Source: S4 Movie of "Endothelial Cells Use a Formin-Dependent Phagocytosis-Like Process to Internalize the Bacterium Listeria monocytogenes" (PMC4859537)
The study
The authors infect cultured primary human umbilical vein endothelial cells (HUVEC) with Listeria and use imaging, siRNA screening and drugs to ask how the bacteria enter and spread.

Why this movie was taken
Wild-type bacteria at high dose kill HUVEC through the toxin listeriolysin O (LLO), so the authors tested a strain with a point-mutant toxin, LLO G486D (JAT983), and filmed its behaviour in living HUVEC. The grey image is transmitted light showing the cells. Bacterial fluorescence is superimposed in green; the strain carries a red fluorescent protein under the actA promoter, expressed only after bacteria reach the host cytoplasm, so the green is a display colour. Single panel. A white line is drawn across the first frame and is absent from the last; its meaning is not stated, though it may mark a border between cells. Playback is 100 times real time; frame interval and time after infection are not given. Scale bar 10 µm (caption prints "10μM").

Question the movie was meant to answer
How do bacteria of this strain behave inside endothelial cells, and do they stay in the cell they occupy?

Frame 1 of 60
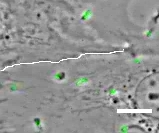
This is a sheet of flat endothelial cells with *Listeria* living inside them. Normally the bacterium is taken up into a vacuole, uses LLO to break that membrane, and reaches the cytosol. There the surface protein ActA recruits the host Arp2/3 complex, and the growing actin tail pushes the bacterium along. In other cell types, a bacterium that hits the plasma membrane can push out a protrusion that the neighbour engulfs, spreading without leaving host cells. The experiment asks whether bacteria with the weakened toxin can still do this in hosts that stay alive.

About nine bacteria are shining from the actA promoter, so they have probably already escaped their vacuoles and LLO G486D still permits that step. They lie singly, not in a packed colony, which fits dispersal by motility but could also reflect separate entries. Some fluorescent signals sit beside their dark bodies in differing directions, perhaps because the bacteria moved between the two exposures; actin tails are unlabelled. The host looks intact, with a smooth nuclear outline, distinct nucleoli and granules clustered around the nucleus. Bacteria occupy both sides of the drawn line; if it marks a cell border, both neighbours are already infected, and a crossing must be seen to show spread.

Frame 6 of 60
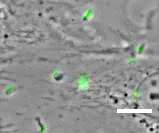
Some of the bacteria are moving through host cytoplasm, probably by ActA-driven actin assembly, while others stay put. The two at the lower granule-rich region travel several body lengths between frames and appear to meet near the mid-cell bacterium. One signal then leaves for the nuclear edge, though identities are uncertain at these step sizes. Such reversals and unequal speeds fit active propulsion better than bulk flow, since neighbouring granules barely shift.

A bacterium near the lower margin advances and then slows, with a dark streak lengthening behind it, probably a dense actin tail. The earlier suggestion that offset dark material was just bodies displaced between exposures may therefore be wrong for this one.

With the line gone, an edge lies along part of its path, supporting a cell border. A bacterium from beside the upper nucleus has moved steadily about 4–5 µm toward the border's extension, but no crossing is evident. The stationary ones may lack productive tails or be confined. Host nuclei remain intact.

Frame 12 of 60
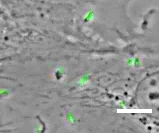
A bacterium is now roaming freely through the cytosol of a living host. One leaves the mid-cell pair, turns at the granule-rich zone and follows a curved path into the peripheral cytoplasm. Its steps are about 3–5 µm per frame, then slow to under 2 µm. Nearby granules hold their places, so ActA-driven propulsion remains the best explanation. Another signal appears among the perinuclear granules after a jump of about 8 µm, so its origin is uncertain.

The bacterium beside the upper nucleus has moved another 3–4 µm and passed the border's presumed extension, then slowed to a creep beside a near-stationary one. This could be the start of spread into the neighbour, but a protrusion or movement beneath overlapping cell edges would look the same.

The dark streak near the lower margin persists and curves while its bacterium slips beyond the field and reappears beside it. A free actin tail would be expected to turn over, so this one may be stabilised, or may be another structure. Other bacteria only pivot or creep, and the visible host nuclei stay intact.

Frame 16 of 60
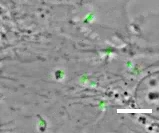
Bacteria are reaching the edge of their host, where the cell cortex seems to resist them. A bacterium at the perinuclear granules runs to the dark edge thought to be the cell border, taking steps of about 7 and 6 µm, then 2.6 and 1 µm as it meets the edge. A dark streak trails it there, probably a dense actin tail. This abrupt braking suggests that ActA-driven polymerization is pushing against membrane and cortical actin, a possible first stage of protrusion. It has not clearly crossed, and the edge itself barely deforms.

Another bacterium curves through the peripheral cytoplasm and back toward the granules, speeding up from under 2 to almost 6 µm per frame with a faint curved trace behind it. Asymmetric tail pushing would explain the arc. Two signals now separate at the mid-cell site; division is possible, but departure of one of the earlier pair is more likely.

Near the lower margin, the bacterium moves back about 2 µm along its curved dark streak, which now looks more like something that holds it than a trail it has left behind.

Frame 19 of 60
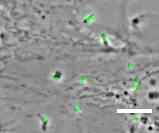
The bacterium that had braked at the host's edge now gets past it, the best evidence so far for movement into a neighbour. It advances about 4 µm, at only 1–1.7 µm per frame, and its rod-shaped body lies wholly beyond the dark edge, which stays in place while the streak behind it fades. ActA-driven actin assembly probably forced it through this resistance. It could now be in a membrane-bound protrusion, perhaps already engulfed, or still in its own cell under an overlapping margin. Its fluorescence does not decide this, because reporter made earlier would persist.

A second possible crossing runs the opposite way. One of the pair just past the border's extension, probably the bacterium from beside the upper nucleus, breaks free after creeping since about frame 8 and runs some 3–4 µm to the edge of the lower nucleus. There it meets one that left the mid-cell site at about 4 µm per frame, which favours departure over division.

Another appears to loop back through the peripheral cytoplasm, though paths come close enough to confuse identities. One more enters beside the lower granules, trailing a dark streak. The lower nucleus stays intact, so this traffic is running in a living host.

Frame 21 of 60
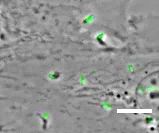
Bacteria that have passed the host's edge and bacteria still free in the cytosol are now behaving differently. The one beyond the edge shifts only about 1 µm over two frames, swinging so that fluorescence and dark segment form a bent shape. A membrane sleeve, or a vacuole left after engulfment, would probably restrict it this way, but a stalled actin tail or an overlapping cell margin would too, so entry into the neighbour stays unproven.

The bacterium in the peripheral cytoplasm covers about 6 µm in one step and nearly 4 µm in the next, turning toward the granules, as asymmetric ActA-driven thrust would make it do. Another runs about 3 µm, then slows among the lower granules. The pair at the nuclear edge separates as both pass across the nuclear outline. The outline stays smooth, so they are probably in the thin cytoplasm above or below the nucleus, and the host still looks intact.

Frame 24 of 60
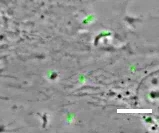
The bacterium beyond the host's edge is moving again, so its pause was not a permanent stall. It turns through roughly a right angle and advances only about 1.5–2 µm over three frames, with the dark segment bent into an arc over 3 µm long behind it. Uneven ActA-driven thrust, or a membrane sleeve deflecting the bacterium, would probably bend it this way. Other bacteria of this strain, filmed in a companion movie, carry similar hooked dark tails, so an actin tail is a better reading than an attached sister cell. The segment also shifts around the bend, whereas a tail anchored in cytoplasm should stay put, so the actin may be carried inside a protrusion. Engulfment by the neighbour is still unproven.

In the cytosol, one bacterium leaves the lower granules for the periphery in slowing steps of about 5.5, 3 and 2 µm. Of the nuclear pair, one creeps to a nucleolus while the other, last seen running toward the edge of the field, is gone.

Near the lower margin, the bacterial signal vanishes, perhaps by leaving the focal plane, but the streak remains. A short-lived cytosolic tail should not outlast it so long; a tail sheathed in membrane might. Other bacteria barely move, and the hosts look intact.

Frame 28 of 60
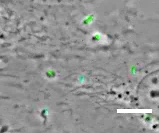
The host's side of the border seems to be pulling back on the bacterium that got past it, or the bacterium has lost its forward thrust. It advances about 1 µm, then its fluorescence returns roughly 3 µm at a steady 1–1.4 µm per frame. The far end of the dark segment shifts much less, so the bent assembly straightens and shortens from over 5 µm to about 2 µm. Elastic recoil or collapse of a membrane protrusion could do this, whether it is failing or being resolved by the neighbour. A rod tipping toward vertical would also look shorter, and the bright surrounding halo fits thick or raised material. This reversal weakens completed spread, and no pinching-off is visible.

In the cytosol, one bacterium leaves view at about 1.5 µm per frame, and the signal by the nucleolus disappears. Fluorescence returns at the upper end of the persistent streak, so its earlier loss may have been a focus change, though a new arrival is possible. The visible host nucleus remains intact.

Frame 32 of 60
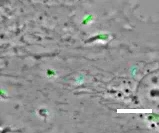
The bacterium beyond the host's edge seems to be pushing again while still held in place. The collapsed 2 µm assembly lengthens to about 6 µm: the dark end shoots back along the border by roughly 1.4 µm in one frame, then creeps, while the fluorescent end advances only about 1.5 µm in all. If the dark segment is an actin tail, ActA-driven assembly against a bacterium restrained by membrane would extrude the tail rearward like this; a rod and tail settling back into the focal plane would look much the same.

A second dark arm, up to about 2.5 µm long, also forms ahead of the bacterium at frames 29–31, so that bacterium and arms make a bent, tent-like shape. It shrinks as the bacterium advances and is gone by frame 32. A folded sleeve of membrane in front of the bacterium would give this; actin assembling at both poles is also possible. Either way, simple recoil or collapse now looks less likely. The bright surround persists and no pinching-off is visible, so engulfment remains unproven.

One bacterium enters view at the periphery, and another shifts about 2 µm beside the lower granules. Signal beside the persistent streak disappears and returns, favouring focus changes there. Most others only creep or pivot, and the visible nucleus stays intact.

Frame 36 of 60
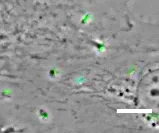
The bacterium past the host's edge turns back and reaches the presumed border again, so nothing is holding it as firmly in the neighbour as I suggested. Its fluorescent end swings toward the perinuclear granules it came from, covering about 3 µm in steps of roughly 0.4, 1.4, 1.6 and then 0.5 µm, and stops on the line where the faint edge runs. Pausing there again suggests that the edge is a real mechanical barrier. The dark segment trails behind and its far end shortens, as expected of an ActA-driven actin tail disassembling at the rear. However, the whole segment also swings with the bacterium, so a flexible protrusion remains possible.

A bright patch briefly stays where the bacterium had been, then disappears, perhaps raised membrane relaxing. The return argues against stable capture by the neighbour; a protrusion still joined to the first cell, or movement under overlapping margins, fits better. A full return crossing is not seen.

One bacterium moves about 1.5 µm inward from the periphery. The others mainly pivot, and the visible nucleus stays intact.

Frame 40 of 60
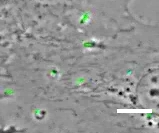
The bacterium that had returned to the presumed border abandons that heading and drives off another way, apparently with a new actin tail. The old dark segment disappears as the rod becomes compact; a dark streak then emerges on the opposite side and lengthens behind the rod, which moves about 4 µm in all, staying within roughly 1 µm of the border on its far side. ActA-driven assembly has probably restarted after the rod turned end for end, or switched to its other pole.

The arrow added by the authors at frame 38 marks this change, perhaps as escape from the membranes left by engulfment. In other cells, *Listeria* engulfed by a neighbour breaks those membranes with LLO and phospholipases [PMC12421892], then rebuilds a comet tail [PMC6363384], which would fit. A bacterium deflected by the border, or one that backed out of an unfinished protrusion, would look similar, and its closeness to the edge does not separate these.

Two bacteria swing around almost in place, as if tethered or thrusting weakly. Both visible nuclei keep smooth outlines, consistent with living hosts.

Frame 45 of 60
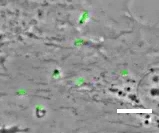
The bacterium beyond the host's edge keeps driving along its new heading, which strengthens the case that it has rebuilt a working actin tail. It advances about 2.5–3 µm, at roughly 0.3–1.1 µm per frame, while the rear of the dark streak stays nearly in place and the streak lengthens and fades. An ActA-driven tail would look like this, with actin added at the bacterium and the older filaments held by the cytoplasm. Earlier the dark segment swung with the rod, as actin inside a flexible sleeve would. The bright halo is also left behind, as if the rod had slipped out of raised membrane, though this cannot show which cell it occupies.

Another bacterium moves about 3.5 µm inward from the periphery at a similar pace, so slow movement alone does not imply membrane confinement. The bacterium beside the curled dark structure mainly pivots, and the one at the lower granules has crept about 1 µm and is last seen sliding behind the scale bar, so its loss is not a biological event. The lower nucleus stays intact.

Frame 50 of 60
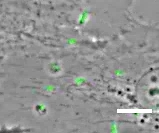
The bacterium beyond the host's edge still has working thrust, but its actin assembly seems to be slowing. It advances about 2 µm on its established heading, at 0.2–0.6 µm per frame, and draws away from the dark material, whose rear stays put and becomes broader and fainter. ActA-driven filaments left in the cytoplasm and disassembling would do this; displaced membrane or thickened host cytoplasm could explain the part that persists. Its direction no longer reverses, which fits freedom from a confining membrane, though not which cell it is in.

In the cytosol, the bacterium coming inward from the periphery speeds up, covering about 8 µm at 1.3–1.9 µm per frame, so the two no longer match in pace as I noted earlier. Below the lower granules, a signal appears and, if it is one bacterium, jumps about 7 and then 4 µm while turning. Others pivot, creep or stay still; the nuclear outline remains smooth, so the host is probably still alive.

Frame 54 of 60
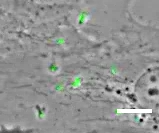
The bacterium beyond the host's edge speeds up instead of stalling, so my reading last time that its actin assembly was slowing now looks wrong. It advances about 3.5 µm on the same straight heading, at 0.6 rising to 1 µm per frame. The dark material left behind largely fades, as ActA-nucleated filaments would when they disassemble in place, which weakens the idea of permanently thickened cytoplasm. Sustained motion probably means no membrane confines it, but not which cell holds it.

In the cytosol, a signal over the nucleus passes its edge and, if it is one bacterium, runs in steps of about 4, 9 and 7.5 µm past stationary granules to the mid-cell bacterium. Efficient actin thrust fits this better than flow. The bacterium coming inward from the periphery instead slows to 0.6–1 µm per frame, so the pace varies within one host. Others mostly pivot, and the nuclear outline stays smooth.

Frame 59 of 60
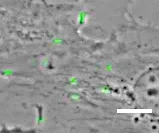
Cytosolic bacteria are still moving fast under actin-based thrust late in the movie. The bacterium that ran in past the nucleus goes beyond the mid-cell one and overlaps the slow inward-moving bacterium; signals then depart in opposite directions at about 3–4.6 µm per frame, one to the periphery and the other braking to 2 µm at the perinuclear granules. They probably passed each other, but rebound is possible. A third runs inward from below the granules at 2–3.4 µm per frame, turning and leaving a dark streak several micrometres long, the clearest candidate actin tail among these runs. Granules barely shift, arguing against flow.

Near the lower margin, the forked dark structure straightens to 4–5 µm with fluorescence at one end. A bacterium at the tip of a flexible protrusion, or on a long-lived tail, could uncurl like this; linked sister cells are also possible.

The bacterium beyond the presumed border, if followed correctly, shifts under 1 µm, so its run has paused. Mobility with intact nuclear outlines is well supported here; transfer into a neighbour remains suggestive, since no plasma membrane marker shows which cell holds it.

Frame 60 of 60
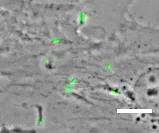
Actin-based motility is still running as the movie ends, and one bacterium now gives the clearest view of how its tail is renewed. The bacterium running inward from below the granules advances another 3 µm, up against the near-stationary mid-cell bacterium. Its dark streak extends toward the new position while the oldest part fades, as expected if ActA nucleates filaments at the bacterial surface and the host disassembles them at the rear.

The bacterium that had braked at the perinuclear granules moves again, about 2.8 µm among granules that hardly shift, so that slowing was a brief obstruction. The one heading for the periphery leaves view, with a dark streak where it had been.

The bacterium probably past the presumed border creeps only about 0.6 µm, and others stay put. The visible nuclear outline is still smooth, so the LLO G486D strain moves vigorously in an apparently living host; transfer into a neighbour remains plausible but unproven.

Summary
*Listeria* uses LLO to leave its entry vacuole, then ActA recruits host Arp2/3 to build the actin tail that pushes it; tails and membranes are unlabelled here. Bacteria with LLO G486D already shine from the actA promoter at frame 1, so most have probably reached the cytosol. By frames 6–12 some run several micrometres per frame past nearly still granules, while others only pivot. At frame 16 one bacterium brakes at the presumed cell border, and by frame 19 its rod lies beyond it. It then lingers: it bends (21–24), appears to shorten (28), lengthens with a brief second dark arm ahead of it (29–32) and returns to the border line (35–36). From frame 38 it heads off another way with a dark streak re-forming behind it, and continues to frame 54 before slowing at 55–60. Another bacterium probably passes the border's extension the opposite way (frames 6–12), creeps, then runs to the lower nucleus (16–19). Cytosolic runs continue to the end, one trailing a clear streak at frames 57–60. The visible nuclear outlines stay smooth throughout, so the hosts are probably alive. The frame interval is unstated, so speeds per minute are unknown.

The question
The movie answers partly. It clearly shows bacteria of this strain moving in the cytoplasm of hosts that look intact (frames 6–12, 19–21, 51–60), probably by actin-based motility. Whether they stay in the cell they occupy is less clear. One bacterium passes the presumed border (16–19), is confined near it (21–36), then rebuilds a streak and drives on, ending about 4–5 µm from the border (38–60). That order matches protrusion, engulfment and escape into a neighbour, and the authors' arrow at frame 38 marks the change. Against this, the bacterium goes back to the border before the change, no pinching-off is seen, overlapping cell margins could look the same, and the border is inferred from the drawn line. Timing also matters: in epithelial cells the whole transfer takes about 47–73 minutes [PMC12421892], whereas at 100 times real time, and at any playback of five or more frames per second, the 20 frames from crossing to new tail last under 7 minutes. Endothelial cells may be faster, or the bacterium may never have been sealed off. Spread is therefore plausible, not proven. One or two bacteria cannot show how often it happens, and this movie has no wild-type comparison.

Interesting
1. The bacterium past the border turns back to it, then sets off the other way with a streak on its opposite side (frames 33–45). ActA may have changed its working pole, or the rod flipped inside a compartment. The reversal is fairly sure, the cause is not. Film labelled ActA, host actin and a plasma membrane marker together.

2. Motility is very uneven: some bacteria run 4–9 µm per frame (frames 51–54) while others, beside the upper nucleus and left of mid-cell, barely travel throughout. They may have too little ActA, be between divisions, or be trapped in membrane or autophagic coats. The difference is sure, the reason a guess. Compare ActA, ubiquitin and LC3 on movers and non-movers.

3. The dark structure near the lower margin persists, curls (frame 45), and straightens with fluorescence at one end (frame 60). In a companion movie of this strain, near-still bacteria also keep hooked dark tails for many frames. It may be a bacterium on a flexible protrusion with a stabilised actin core; ezrin is found on *Listeria* tails in protrusions but not on those in the main cell body [PMC3728924]. Linked sister cells remain possible. Confidence is low. Label actin, ezrin and plasma membrane, and stain the bacterial wall.

